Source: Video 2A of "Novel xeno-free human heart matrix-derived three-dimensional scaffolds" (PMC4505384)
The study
The authors make porous scaffolds from decellularized human heart extracellular matrix, using a polymer template that is later dissolved, seed them with human heart cells and test how the cells behave in them.

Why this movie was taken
It is part of the functional tests of scaffolds seeded with iCell cardiomyocytes (human, derived from induced pluripotent stem cells) and kept in culture. Scaffolds for these cells were discs 3 mm across and 0.3 mm thick, made with salt grains up to 250 µm. Single panel, no printed labels, clock or scale bar. The shared caption for Videos 2A and 2B lists brightfield and autofluorescence; this file shows blue fluorescence on a dark field, so it appears to be the autofluorescence view, although the caption order would make A brightfield. The cells also carry a red reporter (Myh6 promoter), not evident here. The caption says 10X objective; frame interval and exact culture day are not given. About half of the frames are repeats.

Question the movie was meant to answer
Does the cell-seeded scaffold move, and if so, how is the movement distributed across it and over time?

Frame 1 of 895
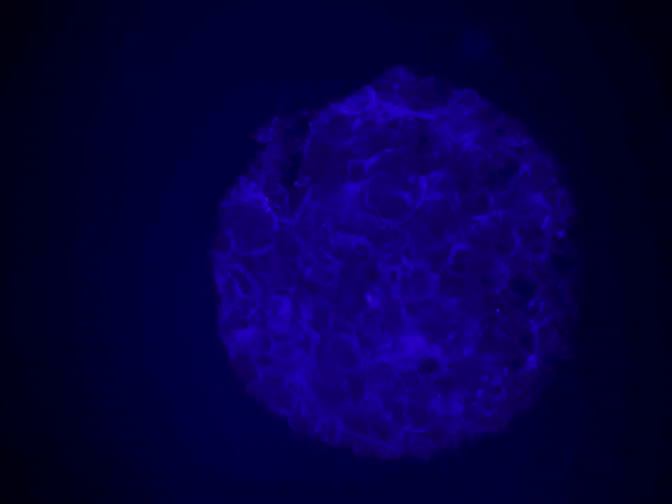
The system is a small engineered heart tissue: human iPSC-derived cardiomyocytes living in a porous disc of decellularized human heart matrix. The matrix carries no motor of its own, so it can only be pulled by cells or pushed from outside. Cardiomyocytes of this kind usually fire spontaneously. Each action potential admits calcium, the sarcoplasmic reticulum releases more, and myosin shortens the sarcomeres. Integrin-based adhesions pass that force to the matrix, and gap junctions can spread excitation between touching cells, so well-coupled cells pull together while isolated clusters pull separately. The movie therefore uses scaffold displacement as a readout of contraction, attachment and coupling.

In this frame the whole disc is visible, and its autofluorescence probably comes largely from collagen-rich matrix, with some cellular NAD(P)H. Brighter walls and strands enclose dim, rounded spaces, consistent with pores left by the salt grains. The network is uneven: a cleft partly separates a thin flap from the upper margin, and such a loosely held piece may yield more easily than the dense interior. Individual cardiomyocytes cannot be distinguished, so their distribution is unknown. One still cannot show whether they are contracted or relaxed; this frame is the reference position for the walls and margin.

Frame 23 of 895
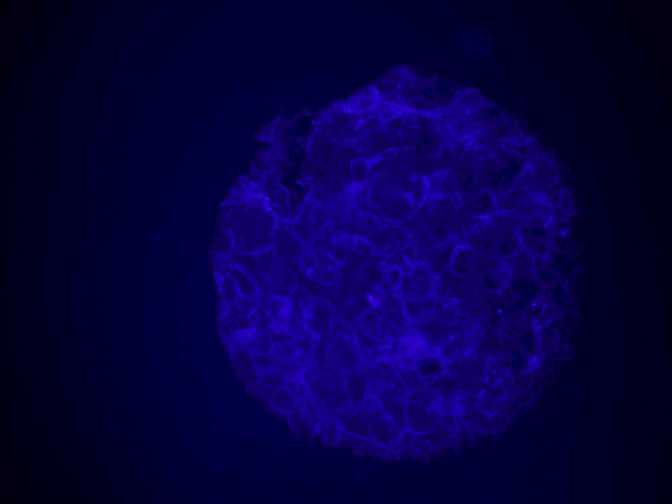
The engineered tissue is releasing a contraction as this interval opens, then rests. At frame 1 the walls and margin opposite the flap are drawn toward the flap; they ease outward by nearly one percent of the disc's width, are almost back by about frame 11, and hold still to 23. The lower margin moves outward by about half as much, while the margin just beside the flap stays put, so this is a change of shape and not a drift of the whole scaffold.

The pore walls also become much crisper early on, but this happens across the whole disc and probably reflects video encoding, not matrix remodelling or a rise in cellular fluorescence. The same crisp mesh then shows the relaxed shape.

A movement in different directions on different sides is what the end of a beat would produce: probably calcium is falling, cross-bridges are detaching and the strained matrix is recoiling. One release without the pull before it cannot yet show that the cardiomyocytes beat.

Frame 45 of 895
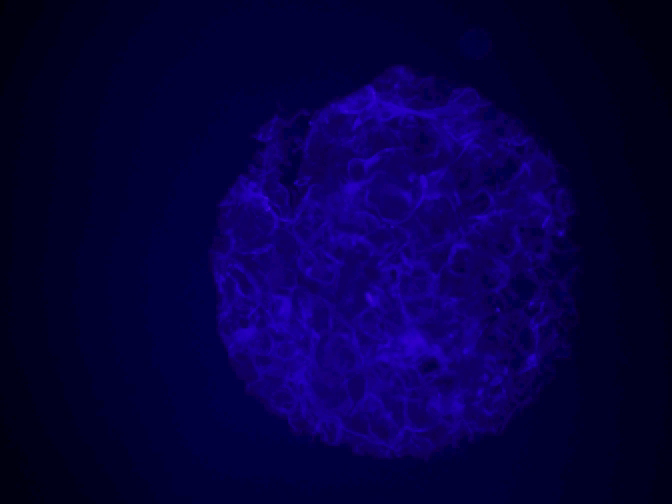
The scaffold now contracts. From about frame 30 the walls opposite the flap and along the upper margin are drawn toward the flap side; they have moved most of the way by 35 and are furthest in near 41, by just under one percent of the disc's width, or about 25 µm if the disc is still 3 mm across. The central walls move about two thirds as far and the flap itself about half. The lower margin moves inward too, but toward the centre, by about half a percent, while the margin just beside the flap hardly moves.

The walls thus converge on that quiet margin from different directions, so the disc becomes smaller; drift or a sideways fluid push would not do this. Cardiomyocytes attached to these walls are probably shortening, with their actomyosin force carried through the connected mesh and the quiet margin perhaps held more firmly. At frame 45 the walls are just beginning to ease outward. With the release seen at the start, this is the second phase of movement, and a full return would support beating.

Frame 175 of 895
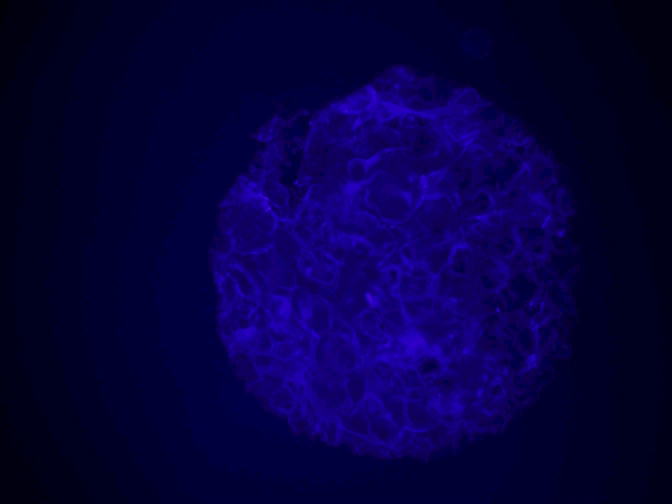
The engineered tissue is beating. The pull of frame 45 is released by about 60, and three further pulls follow, starting near 75, 114 and 158, with walls opposite the flap furthest in near 85, 123 and 169. They are released by about 97 and 136, and the third is still mostly drawn in at 175. Each excursion is a little under one percent of the disc's width, with smaller movement near the centre and an upward-inward movement of the lower margin. Frame 23 was therefore the relaxed phase and 45 a contracted one.

Beats about 40 to 44 frames apart fit spontaneous pacemaking. Probably, coupled cells shorten together as calcium rises, and the stretched matrix restores the walls as calcium is cleared. The pull is somewhat brisker than the release, as expected of a twitch. In a brightfield recording of the same disc, debris lying on the dish stays still while the disc pulls in from its edges, so rocking or stage movement is an unlikely cause. The pores regain their shapes after each beat.

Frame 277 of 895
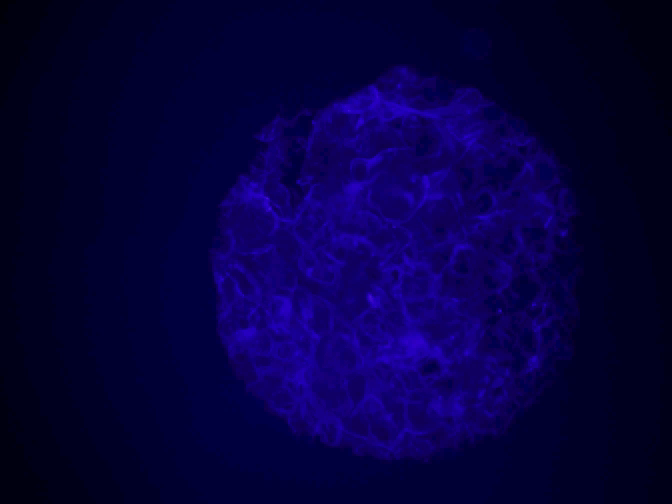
The engineered tissue keeps beating rhythmically. It releases the contraction of frame 175 by about 181, completes a full beat between about 201 and 224, and completes another that starts near 245, is furthest in near 255 and is over by about 269. It ends relaxed at 277. With strokes starting near 75, 114, 158, 201 and 245, the period is about 43 frames. That regularity favours spontaneous pacemaking by the iPSC-derived cardiomyocytes.

The drawn-in phase, taken at half of the movement, lasts about 17 frames each time. The pull takes slightly less time than the return, which fits rapid calcium-triggered shortening followed by calcium removal and elastic recoil of the matrix. Upper and far-side walls shift together by just under one percent of the disc's width, the flap moves about half as far, the lower margin moves toward the centre, and the margin just beside the flap hardly moves. Probably, coupled cells pull the mesh as one unit against a better-held edge. The pore walls regain their arrangement, so the deformation looks elastic.

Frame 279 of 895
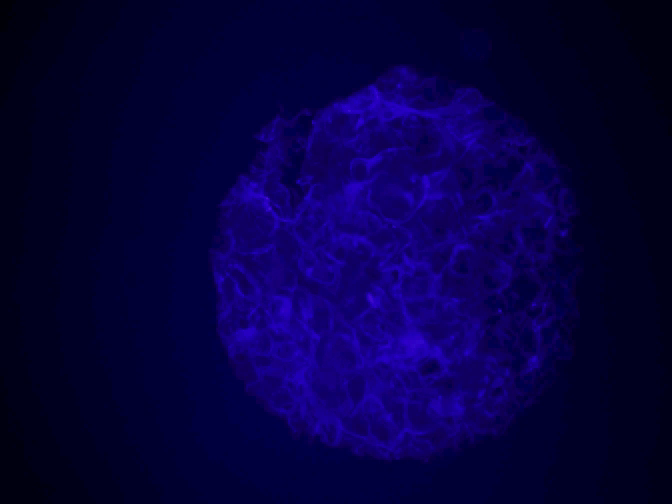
The tissue stays in its relaxed phase: walls and margin opposite the flap hold the outward position they had at frame 277, and the pores beside the flap and in the lower disc keep their shapes. The slightly crisper strands across the whole lower disc probably reflect video encoding, since nothing there changes position.

Two frames, possibly only one new exposure, are too short to test the rhythm. The pause is at least consistent with it, because strokes repeating about every 43 frames would put the next inward pull near 288. Between beats, the cardiomyocytes are probably at low cytosolic calcium, with few cross-bridges attached and the matrix at its resting shape, while their membranes drift toward the next spontaneous action potential. None of this is visible here.

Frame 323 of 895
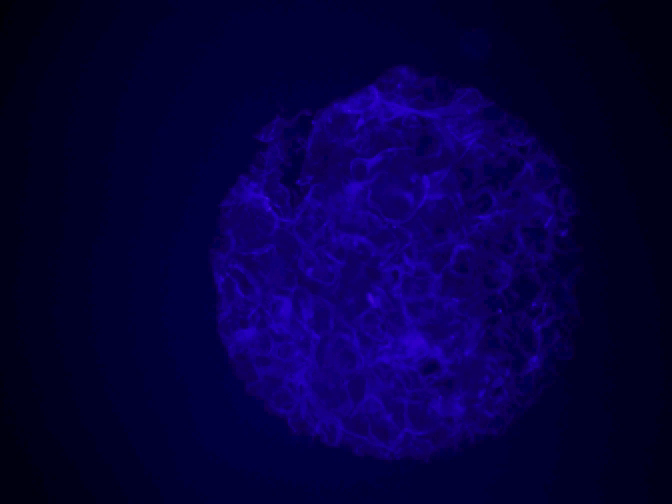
The tissue completes another beat on schedule, which strengthens the case for regular pacemaking. Walls opposite the flap start inward near frame 289, are furthest in near 301 and are back by about 312, then rest through 323. The start matches the one predicted from a 43-frame cycle.

The excursion is about 0.9 percent of the disc's width, equally large at the upper margin and the far margin. The central walls move about two thirds as far, the flap about half, and the walls around the large dark pore in the lower disc also shift, mostly toward the centre, by nearly half a percent. Only the margin just beside the flap is nearly still. The force therefore reaches most of the disc, and the differences probably reflect where the edge is held as well as cell density and matrix stiffness.

The drawn-in phase again lasts about 17 frames. Matching pore shapes at the start and end indicate elastic strain without visible lasting compaction. Simultaneous calcium or voltage recording would show whether all these regions are themselves excited or partly pulled by neighbours.

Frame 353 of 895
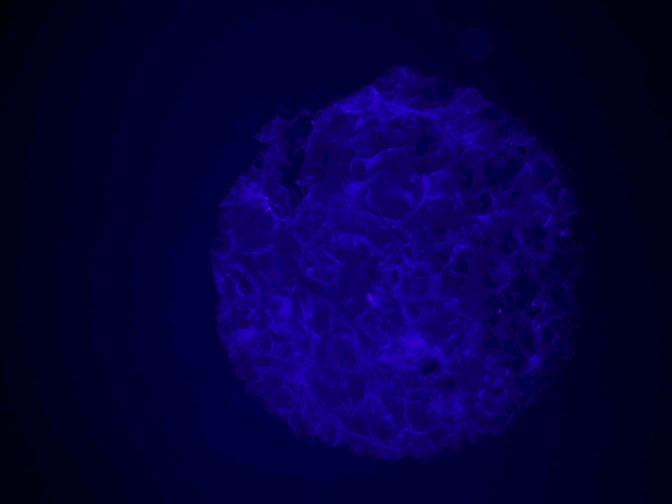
The tissue makes another full-sized pull and recovery, again when the rhythm predicts. Walls opposite the flap start inward near frame 331, are furthest in near 341 and have almost returned by 353. The movement is about 0.9 percent of the disc's width, as large as the previous beat, and came about 42 frames after it.

The centre, flap, lower margin and far side move together to within about one or two frames in every beat so far, close to the sampling limit. That fits one dominant pacemaking group entraining the contracting cells through gap junctions. In other iPSC-derived cardiomyocytes, nearly absent inward-rectifier potassium current (PMC4315032) leaves the membrane unstable, and coupled calcium and membrane clocks set the beat (PMC13466060); probably that happens here.

The lower margin again moves toward the centre by about half a percent, whereas the margin just beside the flap barely shifts, so that edge may hold fewer or weaker cells, or be stiffer or better anchored.

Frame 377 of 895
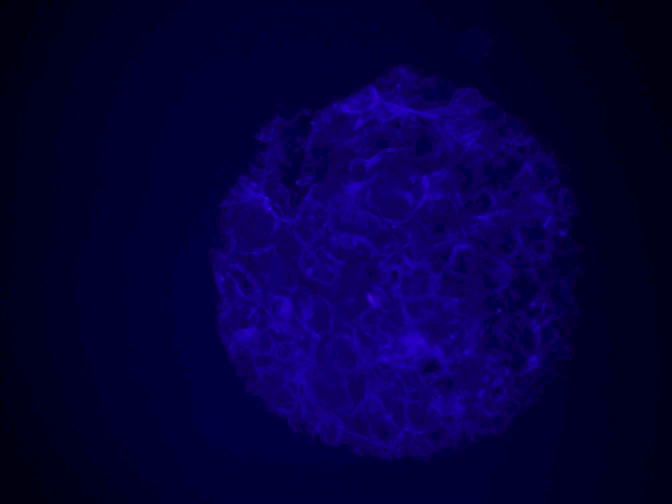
The tissue rests for most of this interval and starts its next pull at the very end. Walls and margin opposite the flap complete their recovery just after frame 353 and stay outward until about 375; by 377 they have moved toward the flap by about a quarter of a usual stroke, and the lower margin has begun to rise toward the centre. Several regions starting together make this the onset of a beat and not drift.

The pull begins about 45 frames after the previous one, slightly later than average, which is ordinary beat-to-beat variation for a spontaneously active group of iPSC-derived cardiomyocytes. Probably the pacemaking cells have just reached threshold and calcium is entering the coupled cells. Before that, completed recovery without further drift fits matrix that has recoiled to its resting shape.

The slight dimming and softening of the walls occurs across the whole disc, so it probably reflects video encoding rather than a change in cell metabolism or matrix.

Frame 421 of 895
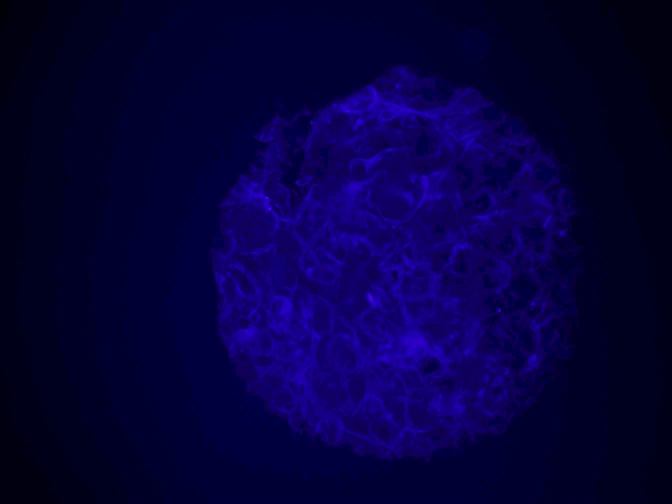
The tissue completes a full beat and starts another. Walls opposite the flap, just beginning to move at frame 377, are furthest in near 389 and back by about 401. They rest until about 418, and by 421 are again drawn in by about a third of a usual stroke. The first movement reaches about 0.9 percent of the disc's width, as large as any so far, so the cardiomyocytes did not skip or weaken.

The next stroke begins about 42 frames after this one, so the slightly late beat is followed by an ordinary interval. Differences of a few frames between beats are usual when spontaneously firing cells set the rate, and these stay within the scatter seen earlier.

The central walls, flap and lower margin move with the far side, and the margin just beside the flap stays nearly still. Pores regain their shapes between the two beats, so neither lasting compaction nor a newly active region is visible.

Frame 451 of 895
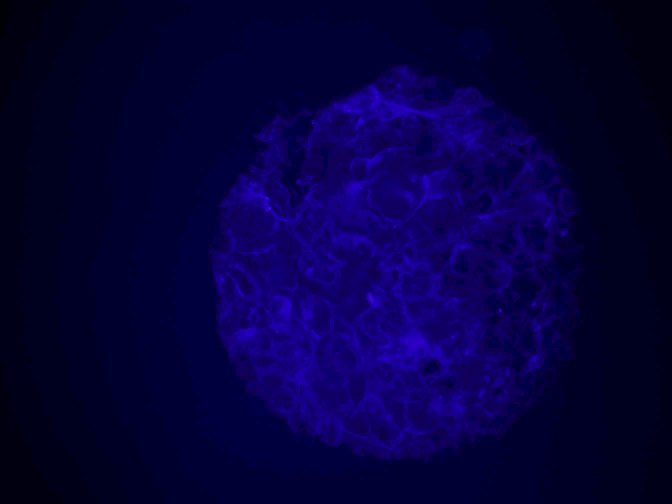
The tissue completes the beat it was starting at frame 421. Walls opposite the flap move on toward the flap to be furthest in near 429, ease outward to about half by 437 and are back by about 443, then stay relaxed through 451. The excursion is about 0.85 percent of the disc's width, with about two thirds of that near the centre, a movement of the lower margin toward the centre of about half a percent, and almost none in the margin just beside the flap.

The beat starts about 42 frames after the one before, so the driver keeps its rhythm. The drawn-in phase lasts about 15 to 17 frames, as in other beats, which suggests that the coupled cardiomyocytes share a similar active period each time. Probably, calcium removal lets cross-bridges detach and the strained mesh recoils; the last part of the return is gradual. The same regional pattern recurs, so the contracting cells and their attachments to the matrix have not visibly changed.

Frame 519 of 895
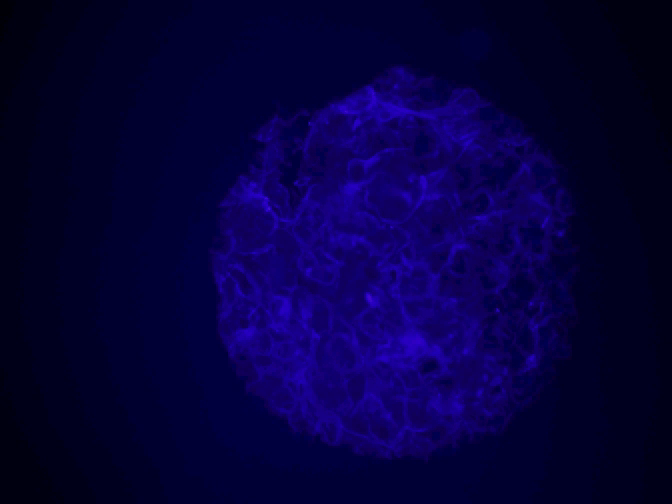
The engineered tissue completes one beat and is contracted again at frame 519. Walls opposite the flap start inward near 463, are furthest in near 473 and are back by about 485; they rest until about 507, move toward the flap, reach their furthest position near 517 and are still there at 519. The shift is about 0.8 percent of the disc's width at the far and upper margins, about two thirds of that near the centre, about half in the flap and almost nil in the margin just beside it, while the lower margin moves toward the centre. That pattern is cyclic compression of a connected mesh and not drift of the whole scaffold.

Beats starting near 245, 289, 331, 376, 418, 463 and 507 fit a period of about 44 frames, with a few frames of variation. A steady pacemaker is therefore likely, and the coupled cardiomyocytes are now probably in the calcium-activated, cross-bridge-bound phase. The return again takes slightly longer than the pull, as expected when calcium removal and recoil are slower than activation.

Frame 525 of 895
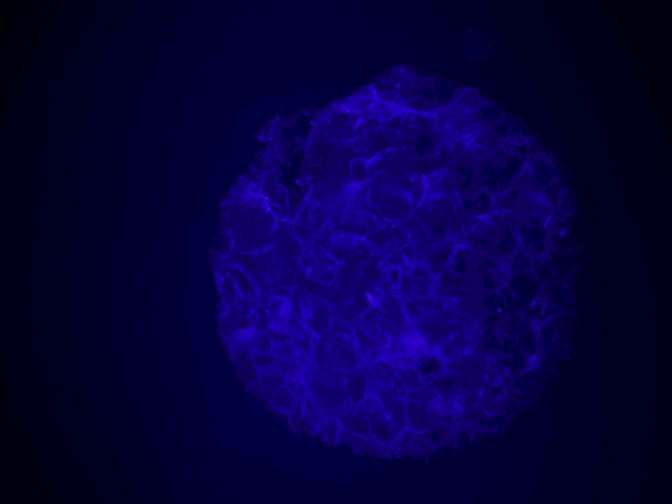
The tissue is letting go of this contraction. Walls and margin opposite the flap are still fully drawn in at frame 519, then ease outward, and by 525 have regained about two thirds of the pull. The central walls follow in step, the lower margin has dropped back outward by about half of its stroke, and the flap is part of the way back, so the recoil retraces the pattern of the pull, a little later in the flap and lower disc.

The drawn-in phase, taken at half of the movement, lasted about 16 frames, a little over a third of the 44-frame cycle and similar to earlier beats. Such a consistent hold suggests that the coupled cardiomyocytes share a similar active period each beat. Probably, calcium is now being returned to the sarcoplasmic reticulum or expelled, cross-bridges are detaching, and the strained matrix is pulling the walls back. If the rhythm holds, the next pull should start near frame 551.

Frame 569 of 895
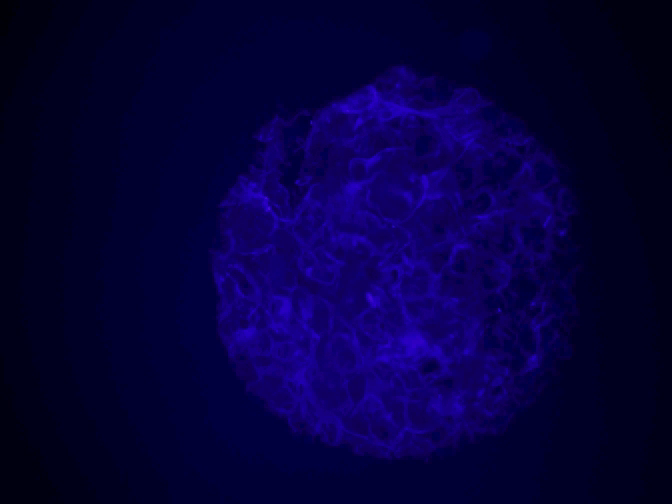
The tissue finishes its release, rests, then makes another full beat on time. Walls opposite the flap are back by about frame 528 and stay outward until about 550; they then move toward the flap, are furthest in near 561 and have regained about two thirds of the distance by 569. The stroke is about 0.8 percent of the disc's width, the same size as earlier ones, with about two thirds of it near the centre and a movement of the lower margin toward the centre.

The pull starts about 43 to 45 frames after the previous one, as the rhythm predicted. Probably, the coupled cardiomyocytes spent the rest with low cytosolic calcium until the pacemaking cells reached threshold and triggered another round of cross-bridge force. At 569 calcium is probably falling and the matrix is still recoiling. The pores show the same arrangement in the rest as before, so there is no visible lasting compaction.

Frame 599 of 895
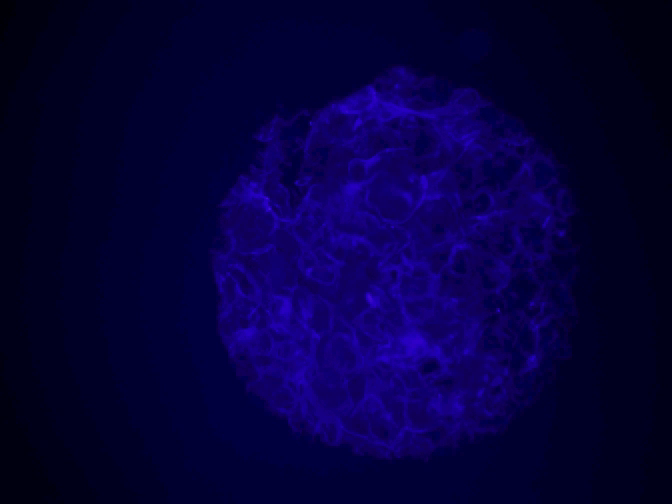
The tissue finishes its release by about frame 573, rests, and begins its next beat at the end. Walls and margin opposite the flap stay outward through 594, start inward near 596, and by 599 have moved toward the flap by about half a percent of the disc's width, roughly two thirds of a full stroke. The walls around the large central pore follow by less, the flap by less still, and the lower margin has already moved toward the centre by about 0.4 percent, so the strain follows the same pattern as earlier pulls.

The stroke comes about 45 frames after the last, within the usual variation of a cycle of about 44 frames. Probably the pacemaking cells have just reached threshold again, and calcium entry and release are starting cross-bridge force in the coupled cardiomyocytes. Most of the pull develops within about four frames, which shows how briskly the tissue activates. The rest before it returns the mesh to its earlier shape.

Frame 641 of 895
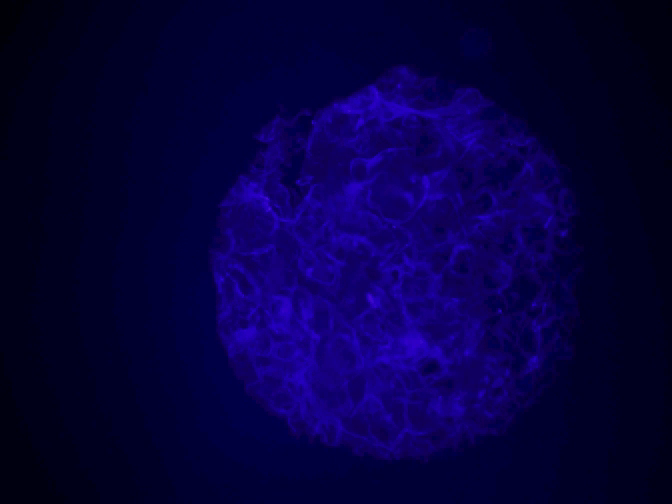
The tissue finishes the beat that began near frame 596 and then rests. Walls and margin opposite the flap are furthest in near 605, with a stroke of about 0.85 percent of the disc's width, have half returned by 614, and are outward by about 618 and through 641. The central walls move about two thirds as far and the lower margin rises toward the centre and falls back; the margin just beside the flap stays nearly still. Strands look crisper at the end across the whole disc, probably from video encoding.

The drawn-in phase lasted about 16 frames, like earlier beats. Probably, calcium removal let cross-bridges detach and the strained mesh recoil, and the coupled cardiomyocytes are now between action potentials. The return to an outward position again suggests elastic strain without visible lasting compaction. At 641, about 45 frames after the last start, no new pull has begun, which is at the late end of the earlier intervals but not yet a missed beat.

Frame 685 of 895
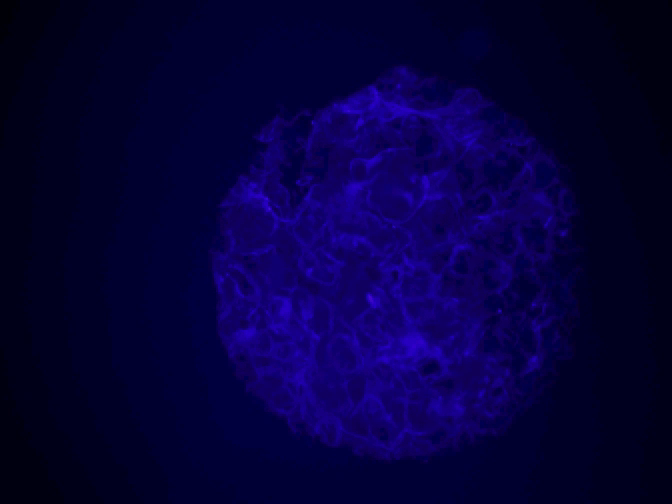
The tissue makes another full beat, a little later than before, and then rests. Walls opposite the flap start inward near frame 645, are furthest in near 655 and are back by about 668, then stay outward through 685 apart from a brief jitter of the whole field near 677, which is not a contraction. The stroke is about 0.85 percent of the disc's width, as strong as earlier ones, so the cells have not lost force.

The pull came about 49 frames after the previous one, compared with 40 to 46 earlier. The drawn-in phase still lasts about 16 frames, so the extra time is spent at rest. Probably, the pacemaking cells took longer to drift to threshold, while calcium release and cross-bridge cycling in each beat stayed the same. One long interval is not yet a trend.

The centre, flap and lower margin move as before, and the mesh regains its resting shape, with no lasting compaction.

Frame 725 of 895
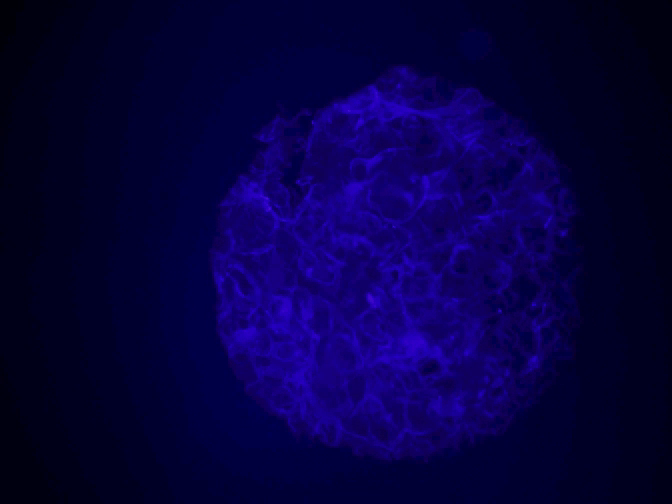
The engineered tissue makes a full beat and returns to rest. Walls opposite the flap start inward near frame 693, are furthest in near 703 and are back by about 715, then stay outward through 725. The stroke is about 0.85 percent of the disc's width, with about two thirds of it near the centre; the lower margin moves toward the centre by about 0.6 percent, and the margin just beside the flap barely moves.

This pull came about 48 frames after the one before. Two intervals in a row longer than any earlier one suggest that the tissue is slowing. Since the stroke keeps its size and its drawn-in phase of about 16 frames, the longer cycle is longer rest. Probably the pacemaking cells depolarise more slowly between beats; cooling on the microscope stage or a change in the medium could do that, but nothing here tests it.

The sharper, brighter strands at 725 appear together across the field without moving, so they probably reflect video encoding rather than a metabolic or matrix change.

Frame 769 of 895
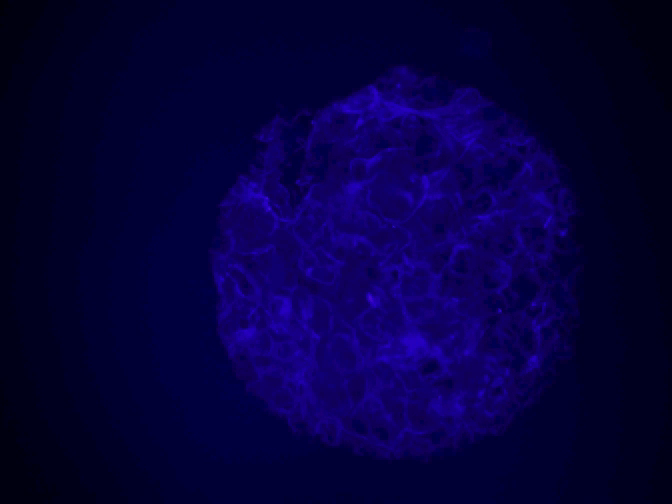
The engineered tissue makes one more full beat, after a longer rest. Walls opposite the flap stay outward from frame 725 until about 746, move toward the flap, are furthest in near 757 and have almost returned by 769. The stroke is again about 0.85 percent of the disc's width, with the same regional pattern: large at the far and upper margins, smaller in the centre and flap, inward in the lower margin, and almost nil in the margin just beside the flap.

The pull came about 53 frames after the one before, following intervals of 49 and 48, so the slowing continues. The drawn-in phase is still about 16 frames, so the cardiomyocytes contract as before and only rest longer. Probably, the pacemaking cells reach threshold more slowly while coupling and force are kept, because a failing connection would be expected to shrink the stroke or move some regions out of step, and neither is seen.

The gradual dimming spans the disc, so it does not indicate a local metabolic change.

